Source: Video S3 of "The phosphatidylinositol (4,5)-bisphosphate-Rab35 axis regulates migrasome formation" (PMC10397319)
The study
The authors use cultured NRK (rat kidney) cells to ask what signalling acts in the formation of migrasomes, vesicular organelles that form on the ends or branch points of retraction fibers, the thin strands at the trailing edge of migrating cells. One protein they examine is PIP5K1A, a lipid kinase that converts PI4P into PI(4,5)P2; they made knockout cells lacking it.

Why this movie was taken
It is the wild-type (WT) control of a pair; the companion movie shows PIP5K1A-knockout cells filmed in the same way. The cells express TSPAN4-mCherry (red), a tetraspanin that the authors use to mark migrasomes; its signal also shows cell bodies and retraction fibers. Single panel, one colour, live confocal imaging of a field with several cells. One frame every 6 min, 71 frames; the printed clock (hours:minutes) runs from 00:00 to 07:00. Scale bar 20 µm.

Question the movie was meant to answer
How do wild-type cells migrate, and what retraction fibers do they leave, as a reference for comparison with the knockout cells?

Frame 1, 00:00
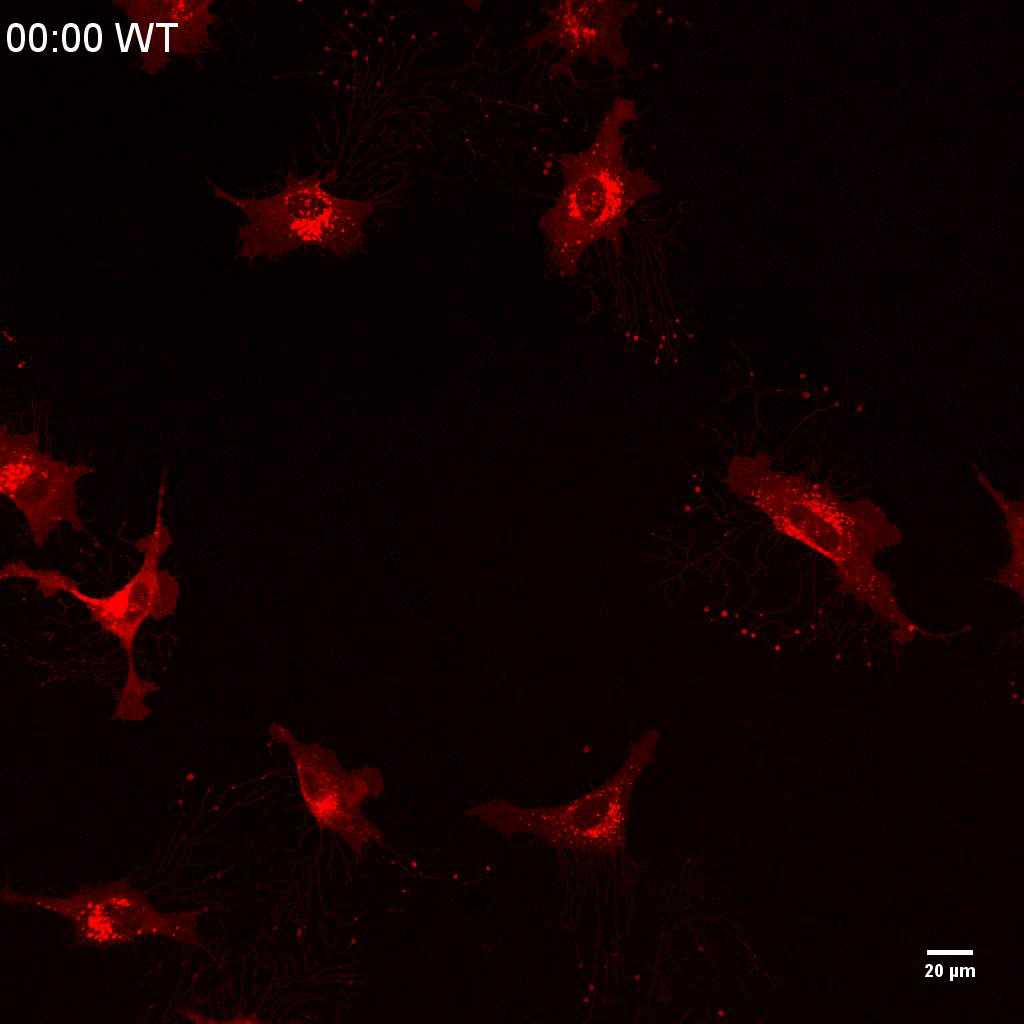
These rat kidney cells crawl as individuals. Each pushes out a thin, actin-driven lamella at the front and pulls its rear forward, and where the rear membrane stays stuck to the substrate it is drawn into retraction fibers. In earlier work on the same cell type, a migrasome starts as a small swelling of the fiber, and TSPAN4, joined by cholesterol, then gathers there and stabilises it (PMC9950420). TSPAN4-mCherry therefore reports plasma membrane, fibers and TSPAN4-rich migrasomes, and also bright puncta beside the nucleus, probably endosomes, lysosomes or Golgi carrying the tetraspanin.

These wild-type cells have PIP5K1A and can make PI(4,5)P2 from PI4P with it. The movie sets the baseline for how far they travel and what they leave behind, against which the knockout will be judged.

The cells are already migrating when filming starts. Most trail fibers tens of micrometres long, so they had moved at least that far beforehand. The lower right cell has a parallel sheaf behind one broad edge, with its two arms spread on the other side, suggesting fairly straight travel, while the large cell above it has fibers on several sides, perhaps from turning or from edges retracting in different directions. Bright beads at many fiber ends, well away from the cell bodies, are probably migrasomes made earlier. Several cells extend competing protrusions, so direction cannot be read from one frame.

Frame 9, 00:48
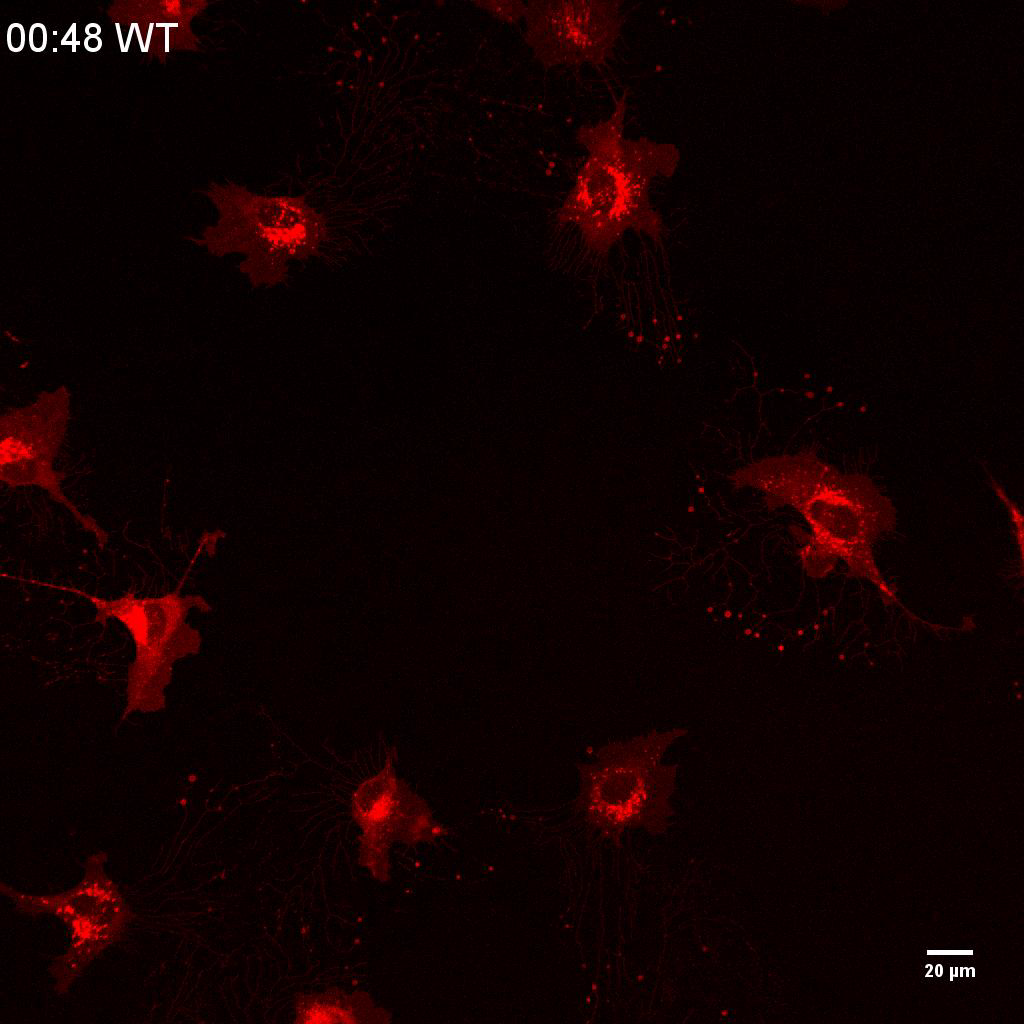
The cells are turning retracting arms into retraction fibers while they settle which protrusion will lead. The lower right cell draws in its long side arm, mostly between 00:24 and 00:42, and shifts away from its sheaf, leaving a faint beaded strand where the arm lay. That supports the earlier reading of the sheaf as its rear. The nucleus of its neighbour to the left moves about 21 µm, roughly 0.4 µm/min; this cell's tail thins to a thread and a fan of fibers appears around the rear, showing that many adhesion points hold membrane while the body pulls away, probably by actomyosin contraction.

The three-armed cell at the left has not kept one front: its upper lamella broadens, then collapses to a strand as the lower arm respreads. Competition for actin and membrane could explain this.

The older beads beside the large right cell stay put as it reshapes, as expected of migrasomes anchored to the substrate. Most newly drawn fibers still lack large beads, so migrasome growth probably lags fiber formation.

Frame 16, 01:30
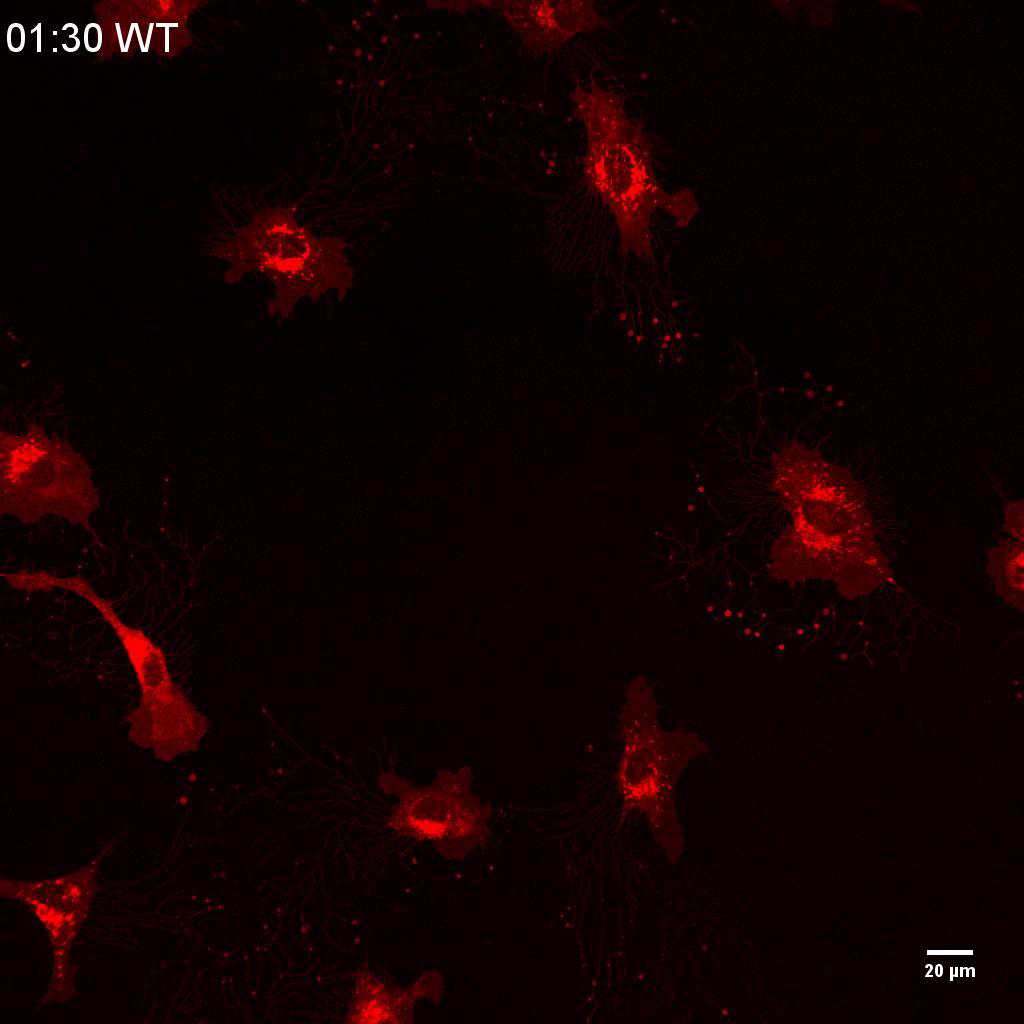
The cells are resolving competing protrusions, and each arm or edge that loses is converted into retraction fibers. The three-armed cell at the left now favours its lower front: the upper arm thickens briefly around 01:00, then detaches between 01:12 and 01:18, leaving branched strands. Its nucleus advances about 20 µm as the lower lamella fans out. The remaining arm thickens into a tail, probably because membrane and cytoplasm are drawn along it while its far end stays attached.

The cell to its right spreads two competing lamellae, then withdraws the lower one by 01:30 and follows the other. The upper left cell loses its old front and spreads on the opposite side, leaving short fibers.

The large right cell withdraws its long tail to a thin strand and spreads a new lamella, yet its nucleus hardly moves. Fibers all around it support the earlier idea of retraction in several directions: fiber formation requires edge withdrawal, not net travel. Most older beads remain in place; the fresh fibers still lack large ones.

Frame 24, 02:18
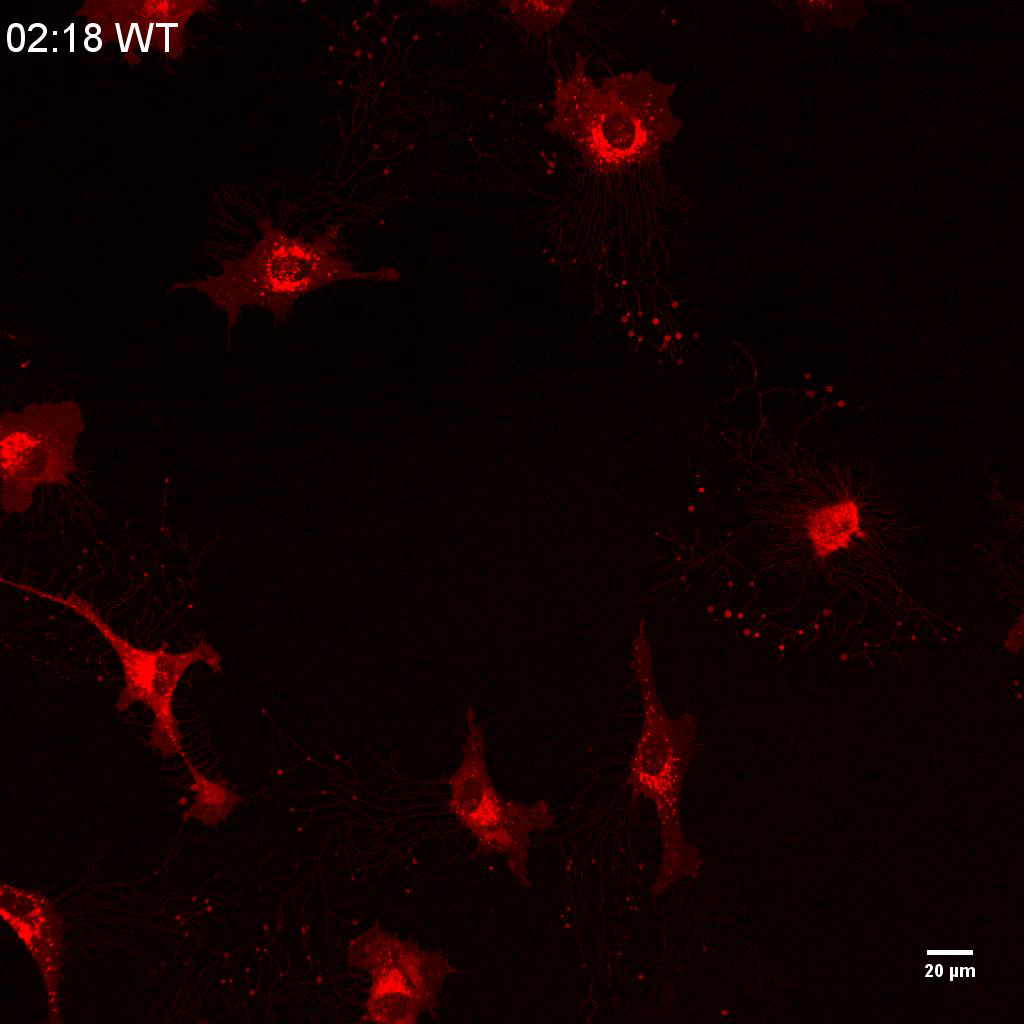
The large right cell abruptly gives up its adhesive spread. It is still broad at 02:00, contracts by 02:12, and at 02:18 is a compact body inside a radial halo of retraction fibers, its nuclear outline no longer clear. This is probably mitotic rounding, in which adhesions shrink and cortical tension rises while fibers keep the cell anchored; detachment or death could look similar, and only later division would settle it. Its older migrasomes stay put.

The upper right cell polarises instead: its lower body retracts, a broad lamella spreads on the opposite side, and the nucleus advances nearly 20 µm, drawing out parallel fibers that reach toward the older beads. Just above those, the first small TSPAN4 beads appear from about 02:00 on a fan of fibers drawn over an hour earlier, probably young migrasomes; the delay fits fibers forming first and TSPAN4 gathering on them later.

The three-armed cell's lower front narrows to a stalk with a small spread tip, leaving fine lateral fibers, while a new arm opens and the nucleus barely moves. The lower right cell is likewise stretched between two opposing arms.

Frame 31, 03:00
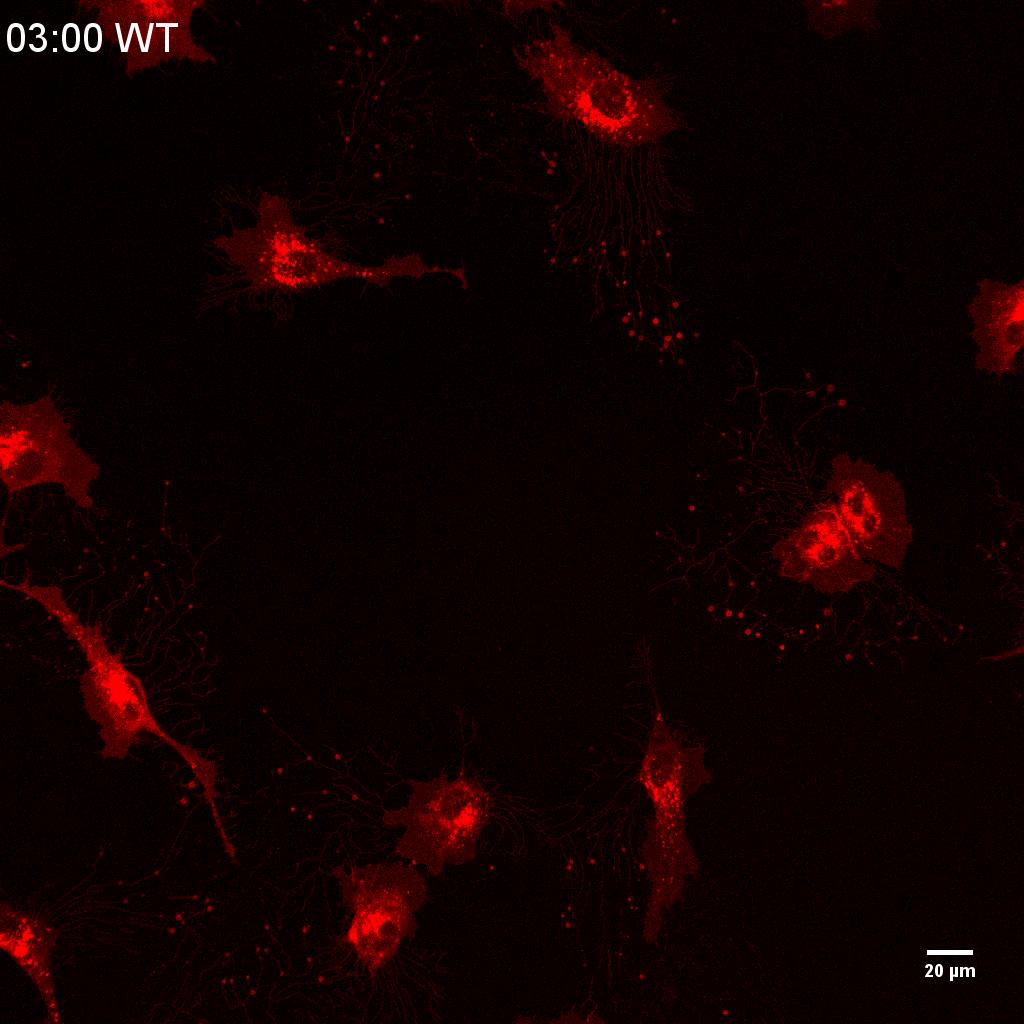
The large right cell has divided, which settles the earlier question: the contraction was mitotic rounding. It becomes almost spherical by 02:24 and stays so through 02:36, is cleaved into two lobes by 02:48, presumably by an actomyosin ring, and by 03:00 the paired daughters have flattened, with dark nuclei reappearing and TSPAN4 puncta around both. Respreading within 12 min suggests that adhesions rebuild quickly; in other cells, mitotic retraction fibers guide this (PMC7614879), and here the daughters reoccupy part of the old halo. The mother's peripheral migrasomes remain in place, so they outlast her division.

Migrasomes are forming below the upper right cell, whose nucleus advances another 14 µm: by 02:36 about a dozen beads mark the younger fibers, most near their far ends, where there were none before 02:00. Growth far behind the body probably reflects TSPAN4 gathering on fibers already laid down.

The three-armed cell absorbs its short arm and, by 02:48, opens a lamella on the opposite flank while its lower stalk thins. The cell to its right reverses: it drops its old protrusions and spreads back over its own fibers, leaving new ones opposite, as another cell crawls up from below.

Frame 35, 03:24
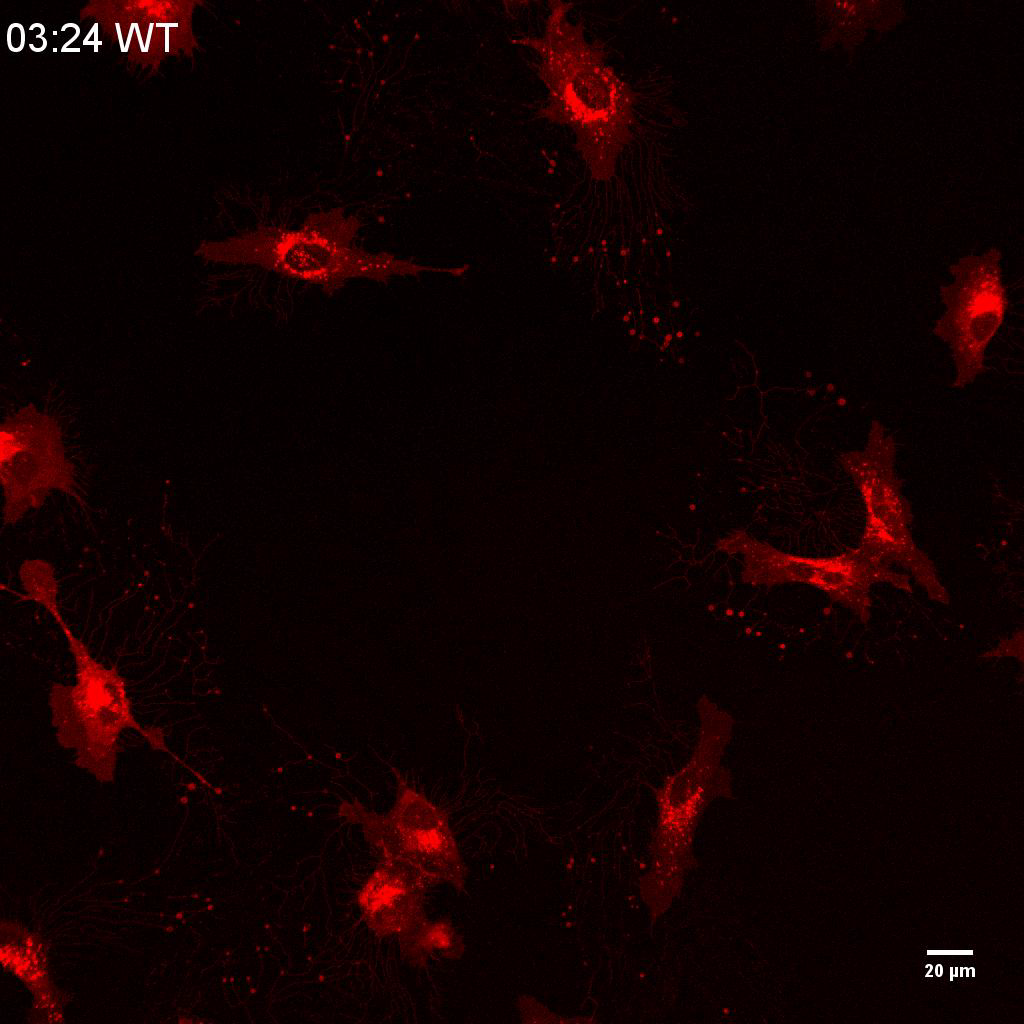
The newborn daughters are becoming separate migrating cells. They elongate from 03:06 and swing into a V, their nuclei moving from about 25 to nearly 40 µm apart while their bodies still meet at one end. Each seems to hold two dark nuclear patches, so the nuclei may be lobed or paired; a membrane marker in one plane cannot decide. Their concave inner edges leave fresh fibers where they had respread, so fiber production resumes within about half an hour of cleavage. Whether a midbody bridge persists cannot be seen. The mother's larger beads stay in place.

The three-armed cell withdraws its lower stalk to a beaded thread by 03:18 while its flank lamella enlarges. Its upper arm thins behind a still-spread tip, suggesting that tip adhesion resists the body's pull. On the branched fibers it drew out before 02:00, beads have risen from two or three to about ten since 02:12, so this trail too is maturing migrasomes.

The lower central pair makes contact by 03:12. The lower cell then becomes compact, with a bright, thick lobe at 03:24; contact-induced retraction is possible, but so is ordinary contraction.

The upper right cell loses its single front: one flank withdraws into fibers while a new protrusion advances over its old trail.

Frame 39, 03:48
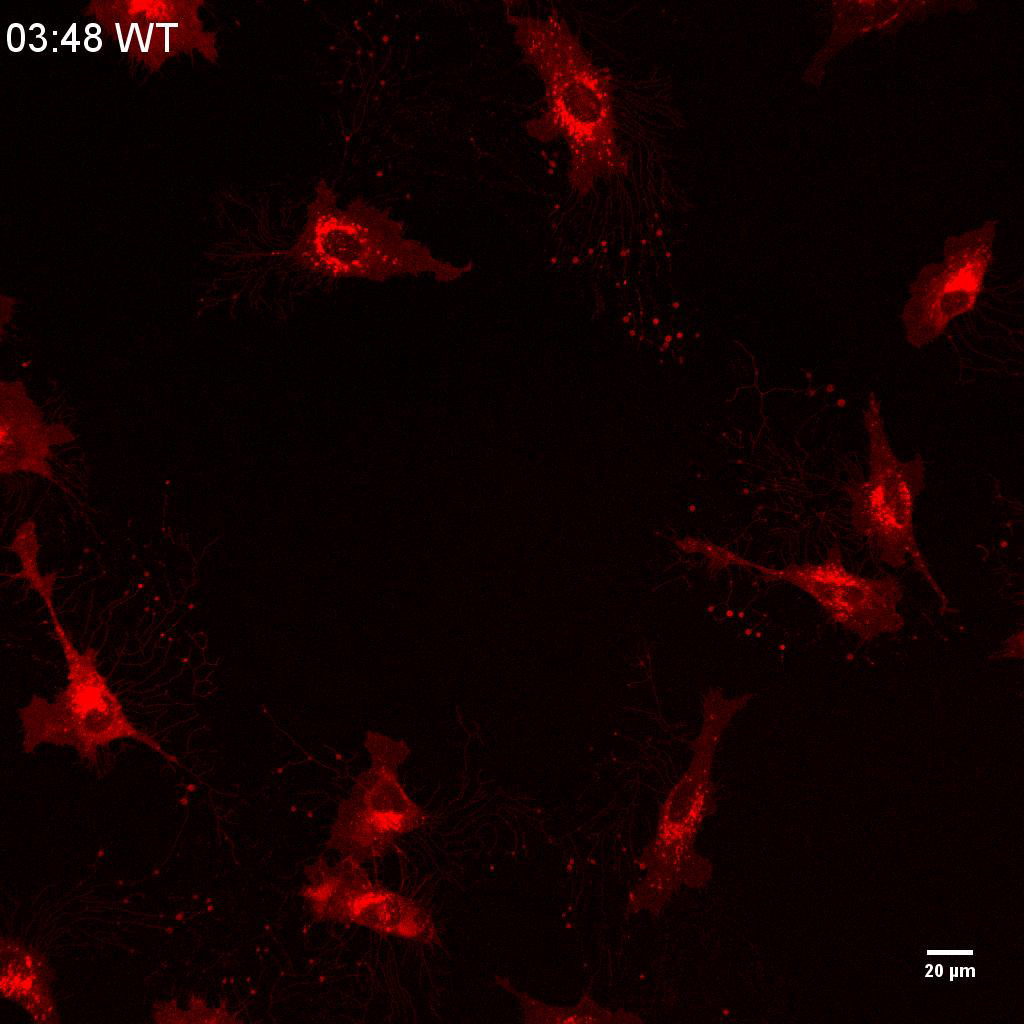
The daughters now part and each polarises on its own. Their bodies pull apart between 03:30 and 03:42, with no obvious bridge left between them, though a fine midbody thread could be missed. The lower daughter spreads a front while its opposite arm thins; her sister also tapers. Their nuclei are now about 45 µm apart. Two of the mother's migrasomes beside the lower daughter disappear by 03:42, one as her body spreads over it. Uptake or detachment could explain this; the rest of the rim mostly stays put.

The lower central pair withdraws, then touches again. The compact lower cell respreads by 03:36, and by 03:42 fibers span a widening gap, so these cells stayed attached to the substrate, or to each other, while withdrawing. By 03:48 the upper cell extends away from its partner, as in contact inhibition of locomotion, but a lobe of the lower cell already reaches back to it.

The upper left cell gains one front: its left lamella collapses to a strand with fibers, the long thin arm on the other side broadens at its base, and its nucleus advances about 14 µm, probably through a shift of contractility to the new rear. The three-armed cell shortens its lower stalk but barely moves.

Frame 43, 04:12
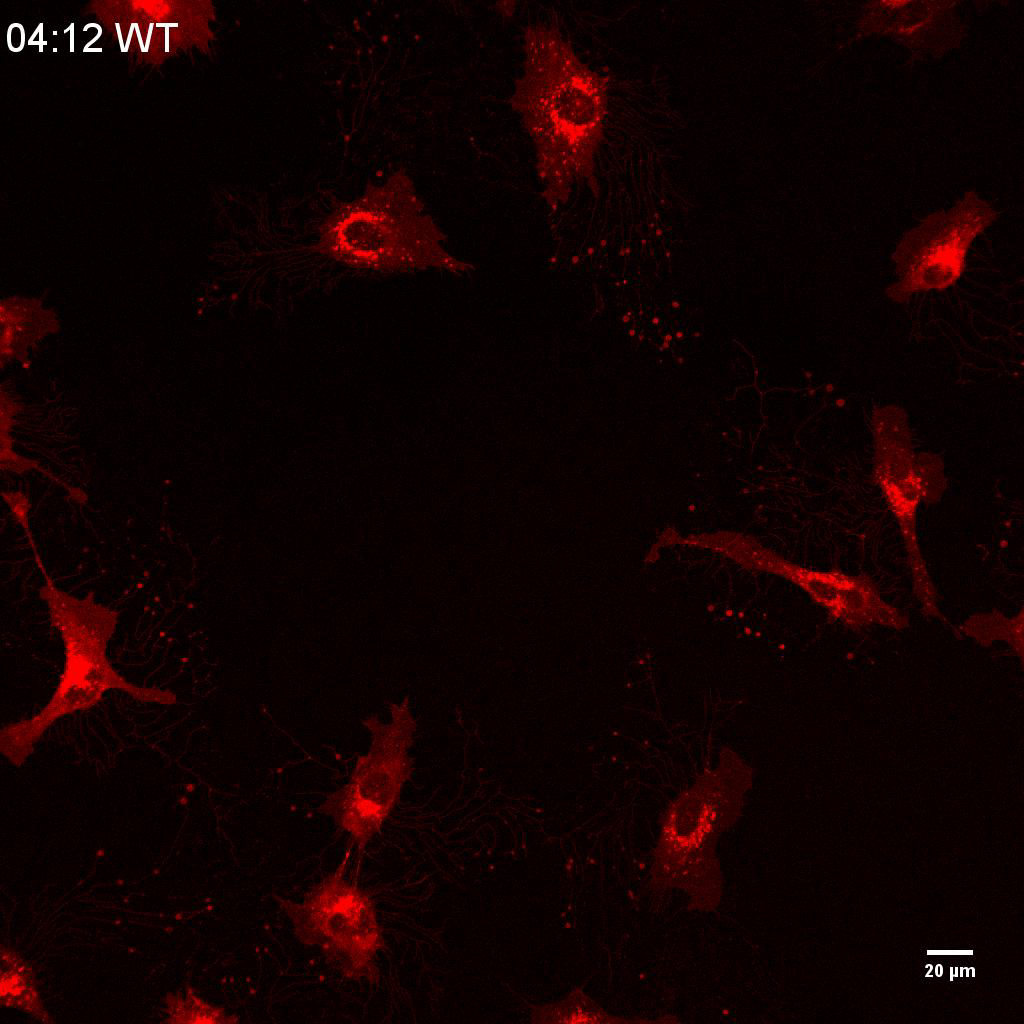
The cells keep reassigning fronts and rears, and losing edges become fibers. The three-armed cell drops its lower stalk to a thread by 03:54, then opens lobes on that flank. One narrows into a side arm while a lower-left front extends; its nucleus shifts only about 14 µm, so opposing arms are probably still pulling against each other. Its lower edge, withdrawing from 03:48, leaves a fresh curved row of fibers without beads.

The lower central pair stays joined by a broad neck at 04:00–04:06, which resolves into a few straight, probably taut strands by 04:12. The lower cell's nucleus moves about 20 µm sideways, leaving fibers behind. Repeated contact and withdrawal still fits contact inhibition, but adhesion between them may delay release.

The lower daughter's thinned arm thickens and lengthens again, so its polarity is not settled. The lower right cell collapses its upper arm into fibers, then respreads alongside with little net travel. The upper left cell keeps its direction, and a few new beads appear on the fibers of its abandoned front. Most older migrasomes remain in place, but fewer of the mother's are visible now that the lower daughter lies beside and over part of the rim.

